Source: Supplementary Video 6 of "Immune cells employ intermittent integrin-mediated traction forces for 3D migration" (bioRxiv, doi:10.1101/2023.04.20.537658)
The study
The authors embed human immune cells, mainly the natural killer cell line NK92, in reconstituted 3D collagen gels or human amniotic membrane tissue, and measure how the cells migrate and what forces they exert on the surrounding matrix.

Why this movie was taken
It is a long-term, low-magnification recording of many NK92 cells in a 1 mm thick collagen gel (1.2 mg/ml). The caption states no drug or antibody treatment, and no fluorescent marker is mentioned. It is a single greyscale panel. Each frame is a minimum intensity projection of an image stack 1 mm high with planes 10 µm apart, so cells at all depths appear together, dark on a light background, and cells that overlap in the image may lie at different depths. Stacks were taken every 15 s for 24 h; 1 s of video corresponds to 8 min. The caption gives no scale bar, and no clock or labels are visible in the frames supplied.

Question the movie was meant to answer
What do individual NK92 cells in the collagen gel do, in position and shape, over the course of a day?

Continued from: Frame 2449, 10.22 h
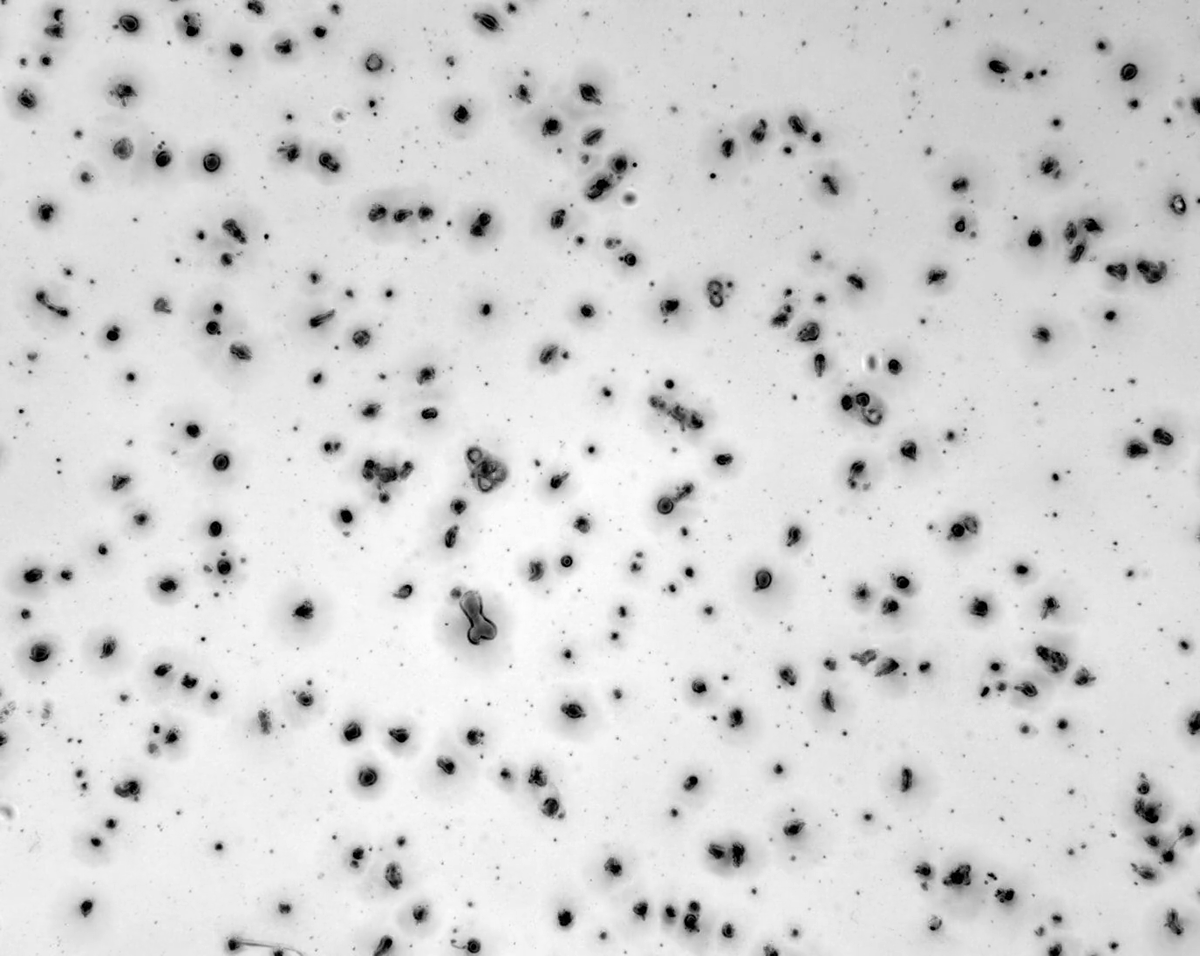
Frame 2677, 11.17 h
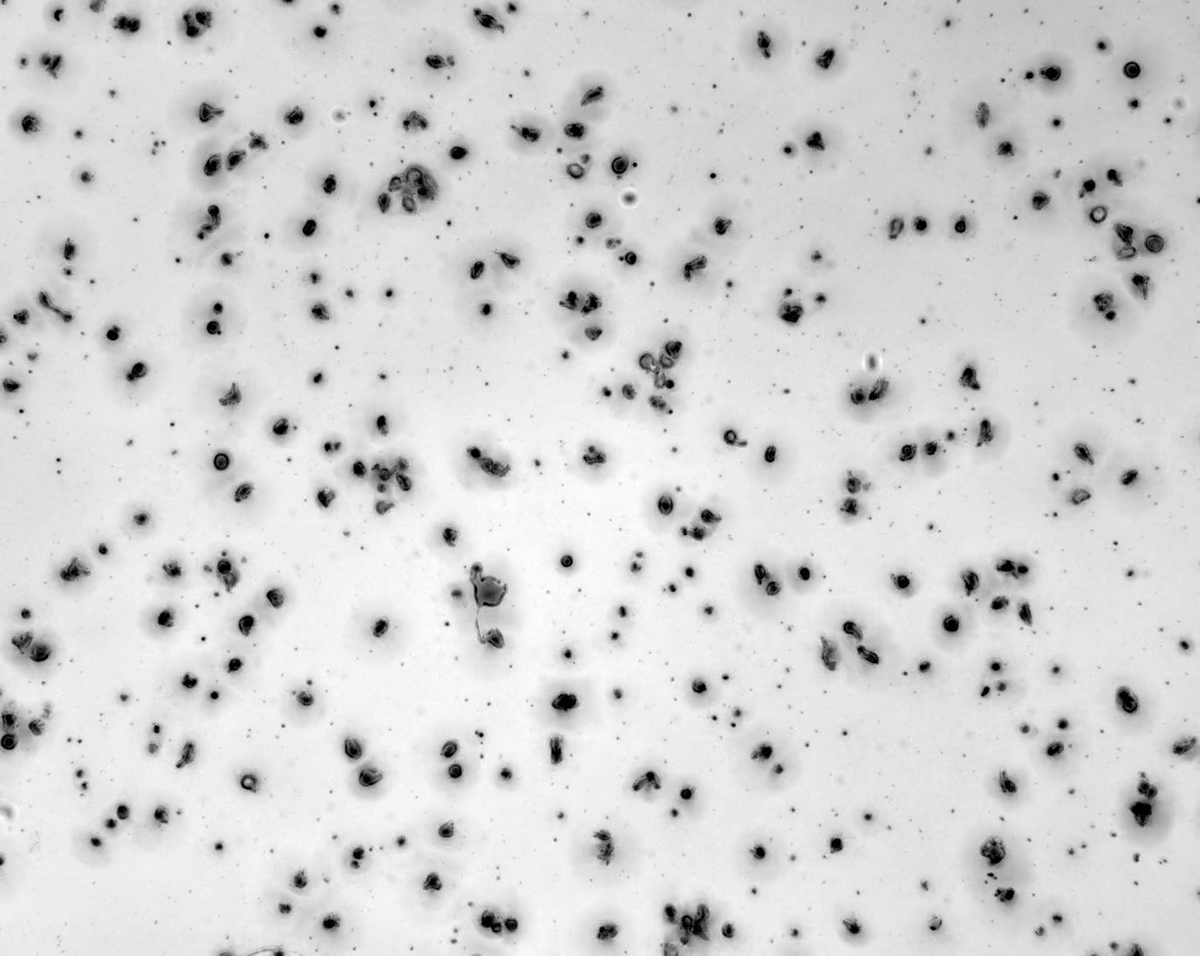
NK92 cells can apparently travel in company without merging into one mass. The pale-centred group moves from left of centre up toward the top, covering about 18 cell widths in an hour, roughly three times the net progress of a typical motile single cell. It opens into a loose trio by 10.54 h, rearranges, shows about four cells by 11.01 h and is a larger, tighter cluster by 11.17 h. Repeated loosening without dispersal suggests weak, renewable adhesion, probably with recruits joining. Their shared pale look may mean they lie at one depth, perhaps near a gel boundary where the mesh confines them less.

Not every cluster migrates: the knot left of centre stays put while its outer members change, so its core may hold non-motile or dead cells. Elsewhere division continues: near the right edge, a round cell that had narrowed into two lobes becomes two separate cells by about 10.5 h, and both later crawl away.

The large body spreads into a triangle with a tail by 10.86 h. By 11.17 h the tail has become a thin thread joining the broad body to a small part about the size of one NK92 cell. A cell pulling away from the body while still attached, or a retraction strand left by a giant cell, would fit.

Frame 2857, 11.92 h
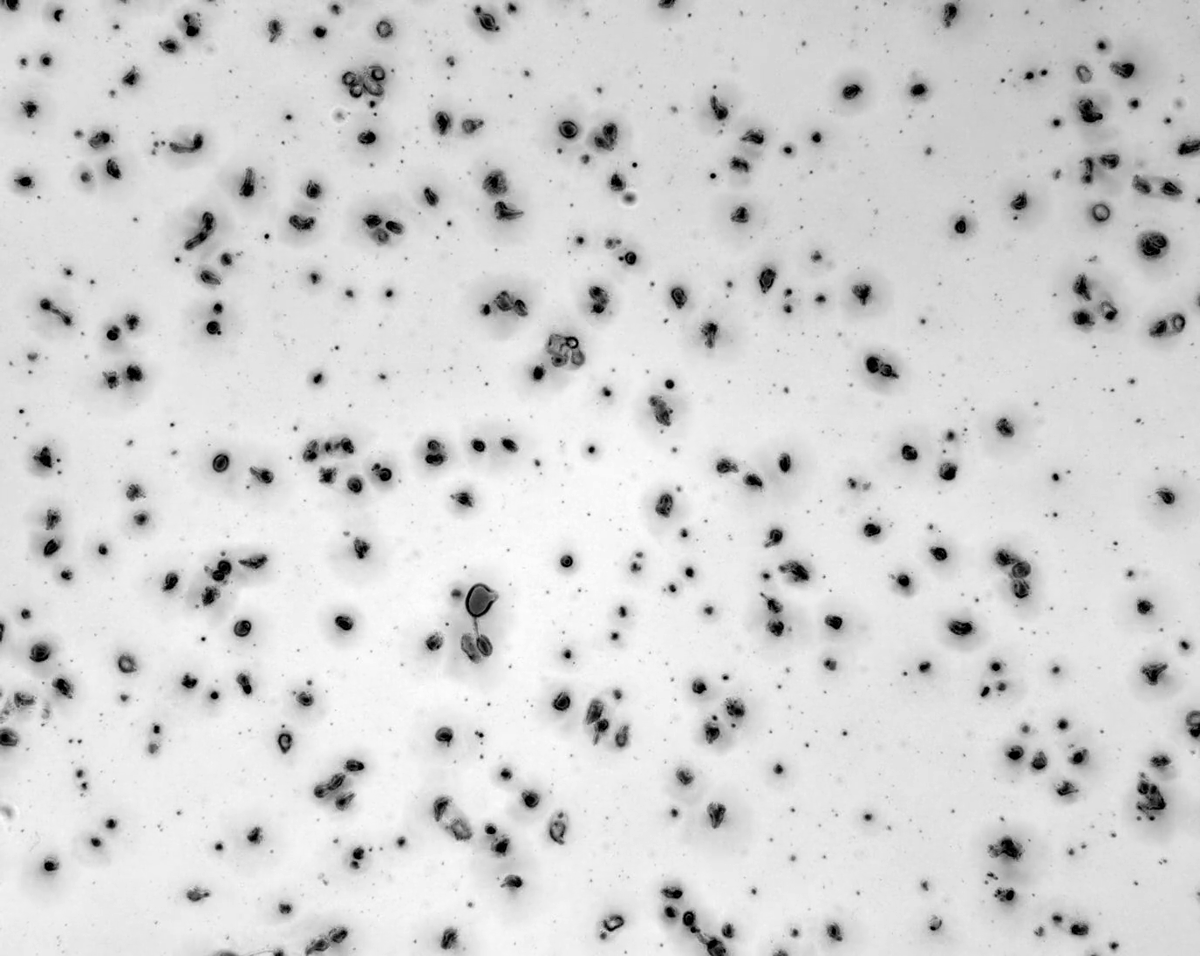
The left-of-centre knot comes apart in a telling way: its outer NK92 cells stream off by about 11.55 h, while two round cells at its core stay put. This supports my suggestion of a non-motile core, around which migrating cells gather only briefly. Immobility elsewhere is transient: near the top, in the upper middle and in the lower left, three round cells pinch in two from 11.1 h onward, and by 11.9 h each has become two separate cells.

Group travel is stop-and-go. The pale-centred group in the upper left lingers, rearranging, until about 11.55 h, then moves quickly toward the top by 11.8 h, still together. A second such group near the centre alternately opens and tightens while shifting left, so cohesive movement is not unique to one cluster.

Right of centre, one cell advances with a long, thin process behind it at 11.4–11.7 h, probably a rear that is slow to detach.

The large body's upper part rounds into a smooth, pointed oval with one continuous margin, while the thread lengthens and persists. A passing neighbour joins the cell at its far end near 11.6 h, so two bodies lie there. Tension rounding the body while a departing cell pulls on a tether would fit, and a single giant cell now looks likelier than a cluster.

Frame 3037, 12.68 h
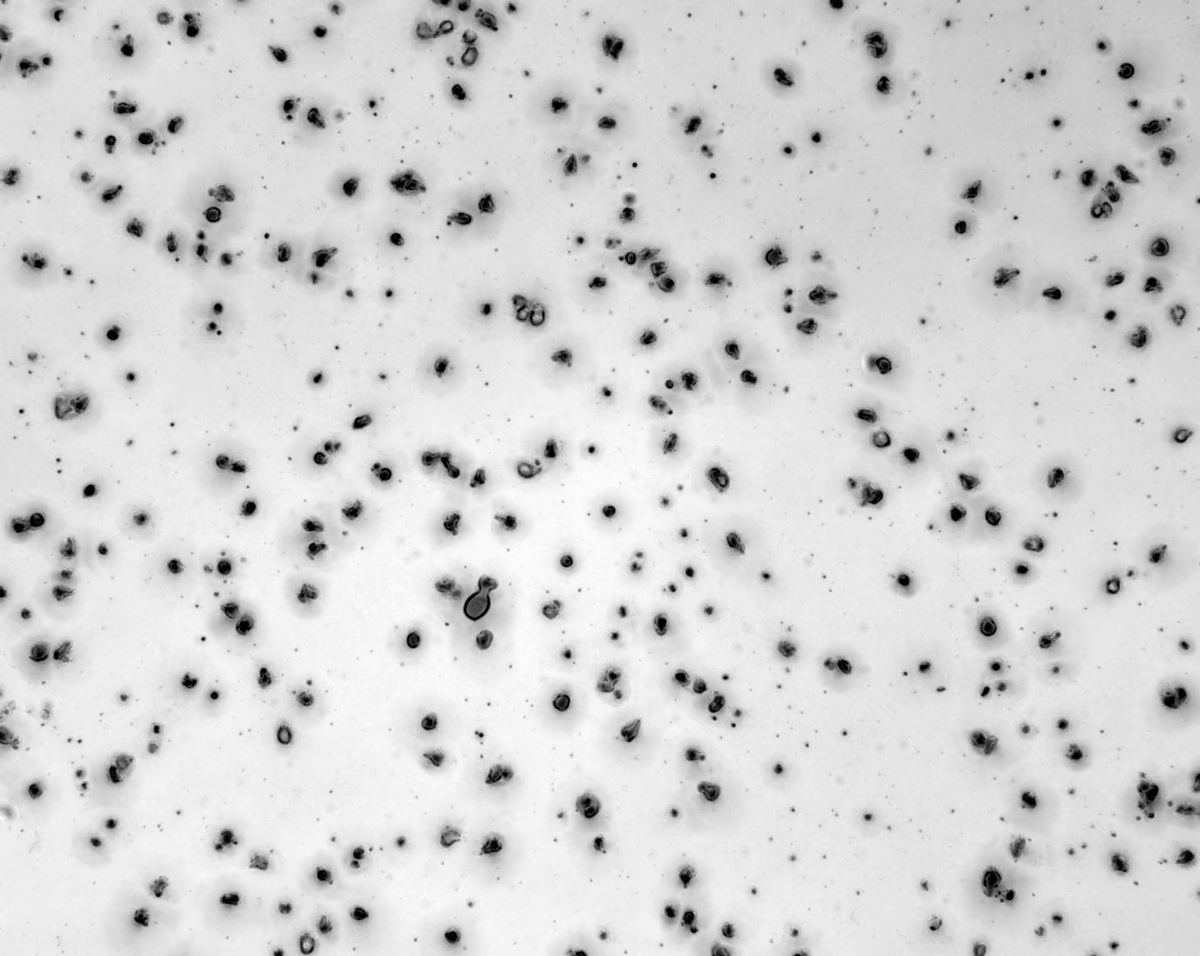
Cohesion among NK92 cells is selective and reversible. The pale-centred group near the centre opens into a ring by 12.05 h, packs into a larger clump at 12.30 h, fans into three arms by 12.55 h, then closes into a trio that has moved up and left by 12.68 h. A darker oval cell beside it at 12.55 h is left behind, so contact alone does not bind a cell into the group. The upper pale group moves rapidly toward the top edge by 12.05 h, then lingers there.

Near the centre, a cell holds a slender process from 12.30 h; the process is shorter at 12.55 h and gone by 12.68 h. It may be a stuck rear finally retracting.

The large body loses its thread by 12.05 h, with a separate cell still lying below. It then stretches and necks at the opposite end, bearing a small lobe. Tether release followed by renewed contraction or protrusion is plausible; a passing neighbour could form the lobe.

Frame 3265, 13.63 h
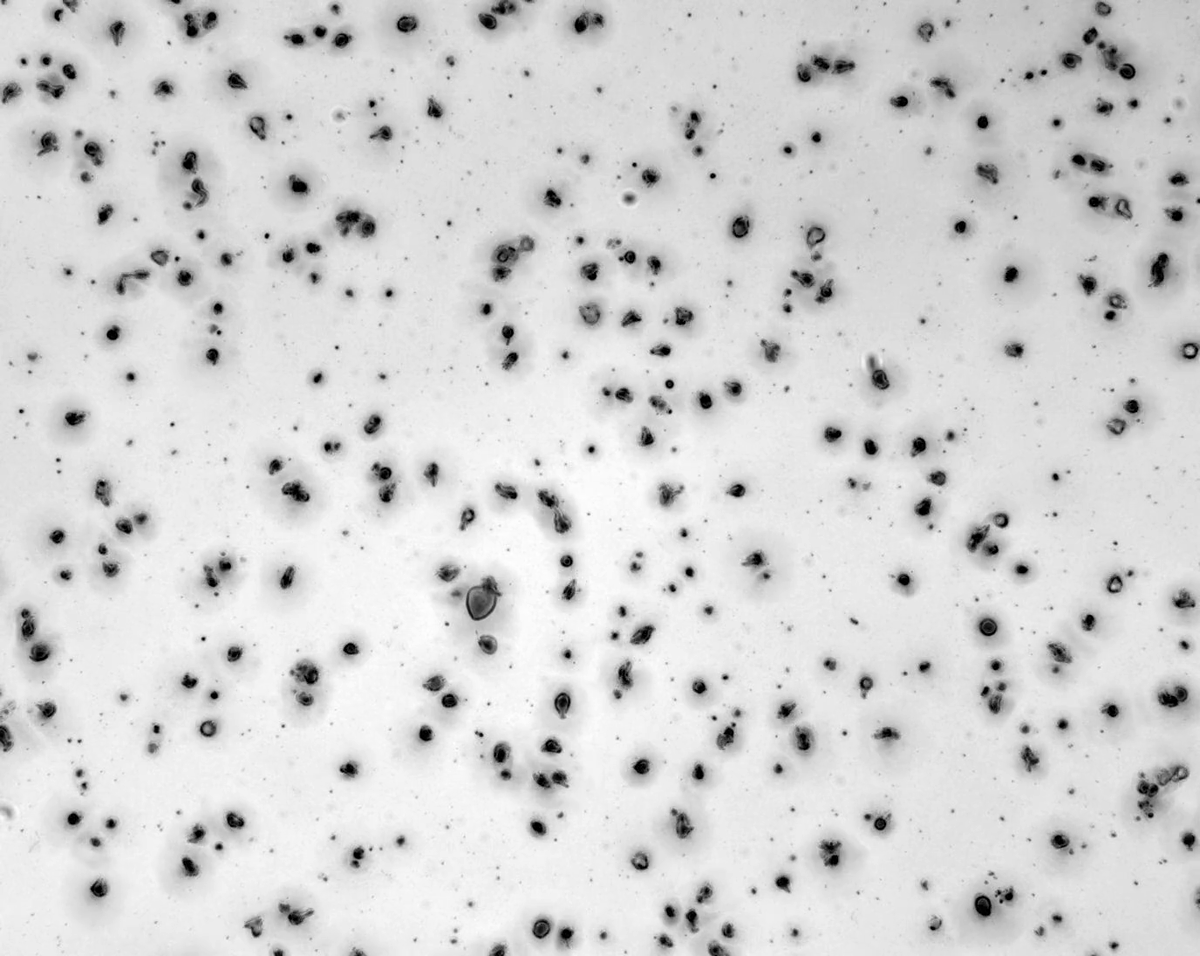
NK92 group travel can reverse course and shed members. The pale-centred group near the centre opens by 12.99 h into about five cells, shifts down toward the large body until 13.15 h, and packs tightly by 13.31 h. It then heads back upward past its starting level, leaving a pair behind by 13.47 h. The reversal argues against a steady guiding gradient for this group; probably its members compete for the lead while weak contacts form and break. The upper group drifts left along the top edge until 13.15 h, then can no longer be identified.

Above the large body, another gathering clumps at 12.99 h, spreads into an arc by 13.15 h and divides soon after, so such assemblies keep forming and dissolving. Meanwhile a round cell in the right half remains fixed.

The large body keeps its neck and lobe until about 13.47 h, then broadens into an oval with the neck almost gone. Because the lobe lasted so long, a passing neighbour looks less likely; a retracting protrusion or an adherent cell fits better.

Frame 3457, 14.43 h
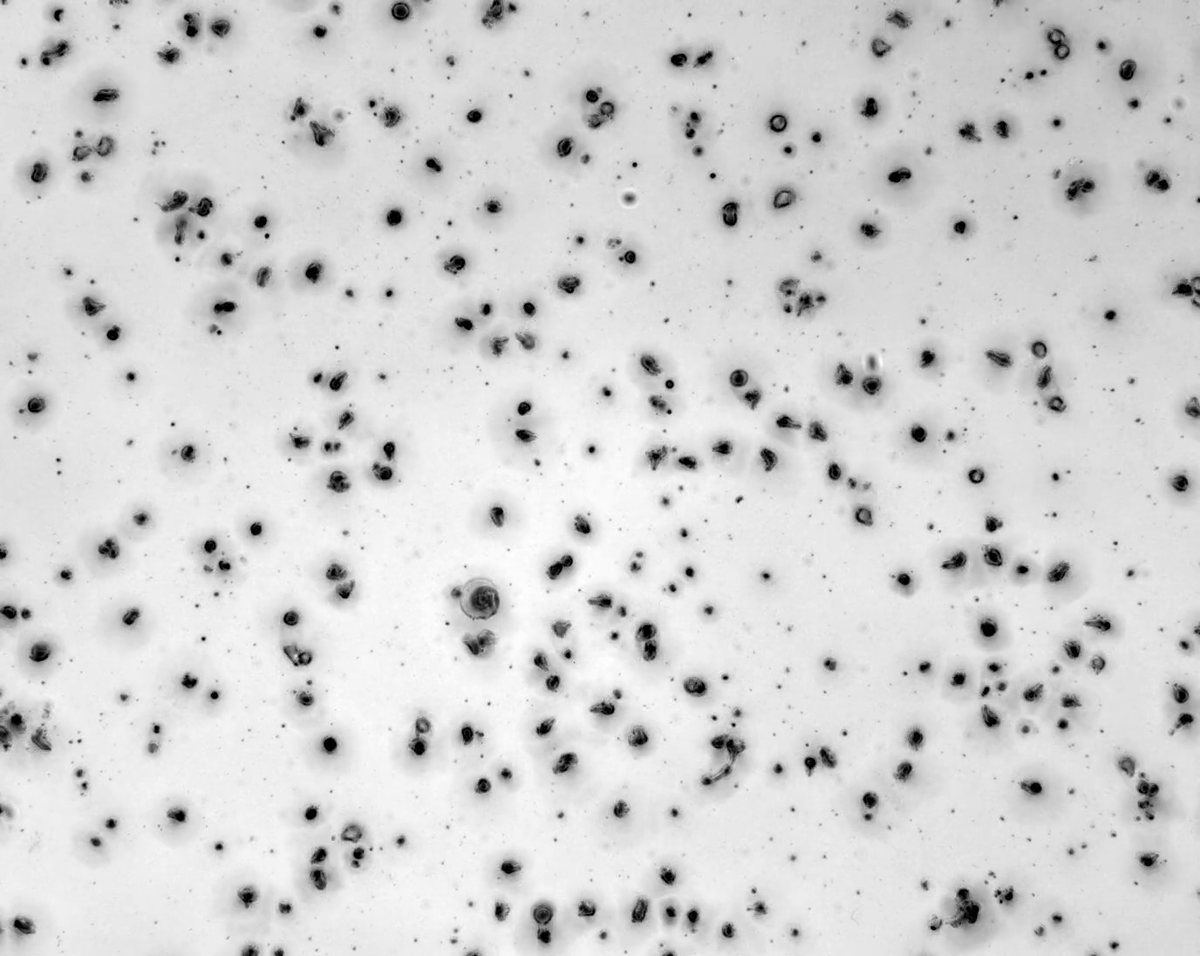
The large body behaves as one giant cell and now loses its shape control. The lobe at its end proves to be a separate NK92 cell, which detaches between 13.74 and 13.82 h and lies beyond the tip as a spindle at 13.90 h. At the same time the body lengthens into a smooth oval and turns pale. Between 14.07 and 14.15 h it abruptly becomes a round disc with a thin margin and a denser patch off centre. Collapse of cortical contraction with swelling would fit injury or early death, possibly after NK attack; mitotic rounding cannot be excluded.

Only afterwards does another NK92 cell reach it: the cell comes from above, touches the margin at 14.28 h, lies over the disc by 14.36 h, and a dark mass occupies the centre at 14.43 h. NK cells can enter other cells, but crawling over it would look the same here.

A second death is clearer. At the top edge, a round cell that had not moved for hours distorts from 14.24 h and breaks into several small bodies by about 14.43 h, as in apoptosis; no attacker is identified.

Around the giant cell, NK92 gatherings remain transient. One beside it tightens by 14.03 h, another below it by 14.16 h, and both have dispersed by 14.43 h.

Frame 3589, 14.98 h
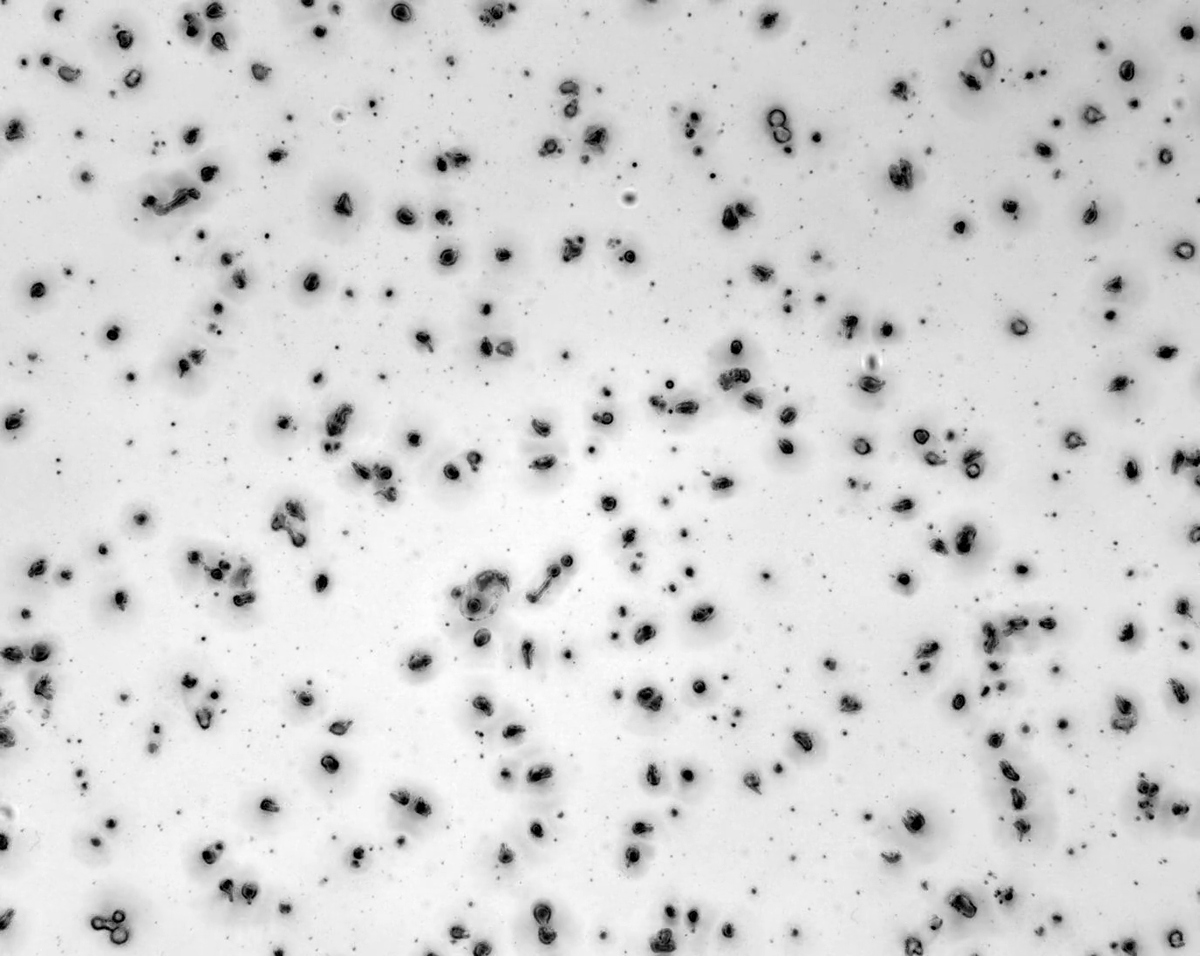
NK92 cells move onto and off the giant cell while its outline stays largely passive. The dark mass shifts to the lower side by 14.61 h and resolves into several cell-sized pieces by 14.71 h. One leaves below, while another works across the upper part of the disc and reaches its upper margin by 14.98 h, which is why the outline there looks irregular. A round, ring-like body is left inside from 14.70 h. Cells may be crawling over or into the giant cell; attack is possible, but lysis is not shown, and the ring-like body could be a cell within it or its condensed interior.

Beside it, a touching pair lengthens into a string with a thin link by 14.89 h. Its upper round end barely moves, so one cell is probably pulling against a neighbour or a snagged rear that resists release.

In the upper right, a ring-shaped cell that has been at rest since about 14.45 h gains a touching twin by 14.9 h, a neighbour seen approaching separately at 14.8 h. Touching rings alone therefore do not show division; a round cell splitting in place does.

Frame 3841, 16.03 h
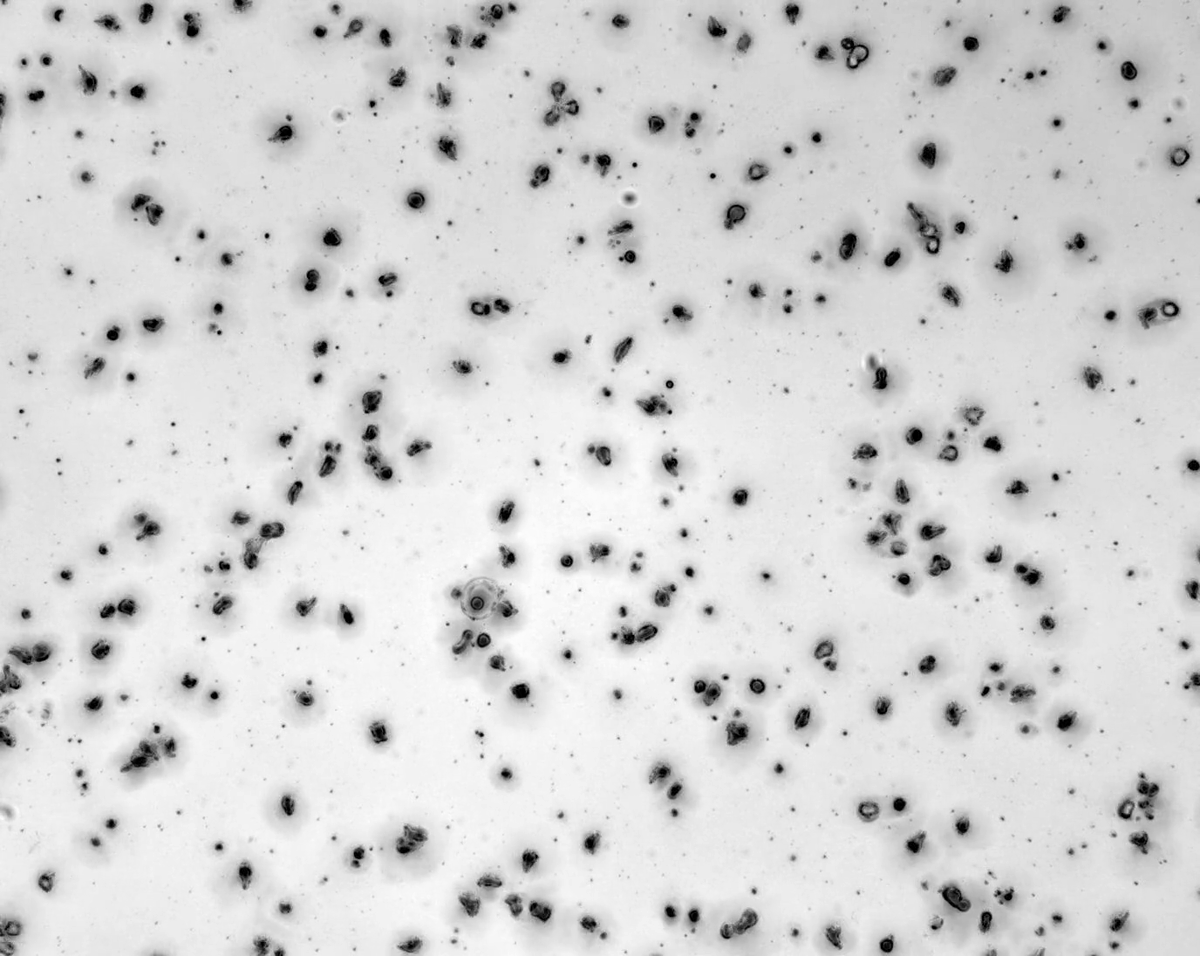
The large body has lost its dynamics. From about 15.16 h the cells over it clear, leaving a pale disc with a thin margin and one dark, round body inside, almost unchanged until 16.03 h. That favours one giant cell over a cluster. The inner body could be an engulfed or invading cell, a condensed nucleus, or a cell at another depth. The pallor and stasis suggest swelling and death, though rupture is not shown. NK92 cells gather against its lower side, so attack remains possible but unproven.

The stretched pair beside it resolves: its round end stays anchored while the link holds until about 15.68 h. By 15.86 h the string has parted, and a tapered cell, probably its freed partner, lies against the large body. Traction or rear contraction probably overcame adhesion to the immobile cell.

In the upper right, the touching ring-shaped pair becomes a trio and travels upward from 15.5 h, so the formerly fixed cell either turned motile or was towed.

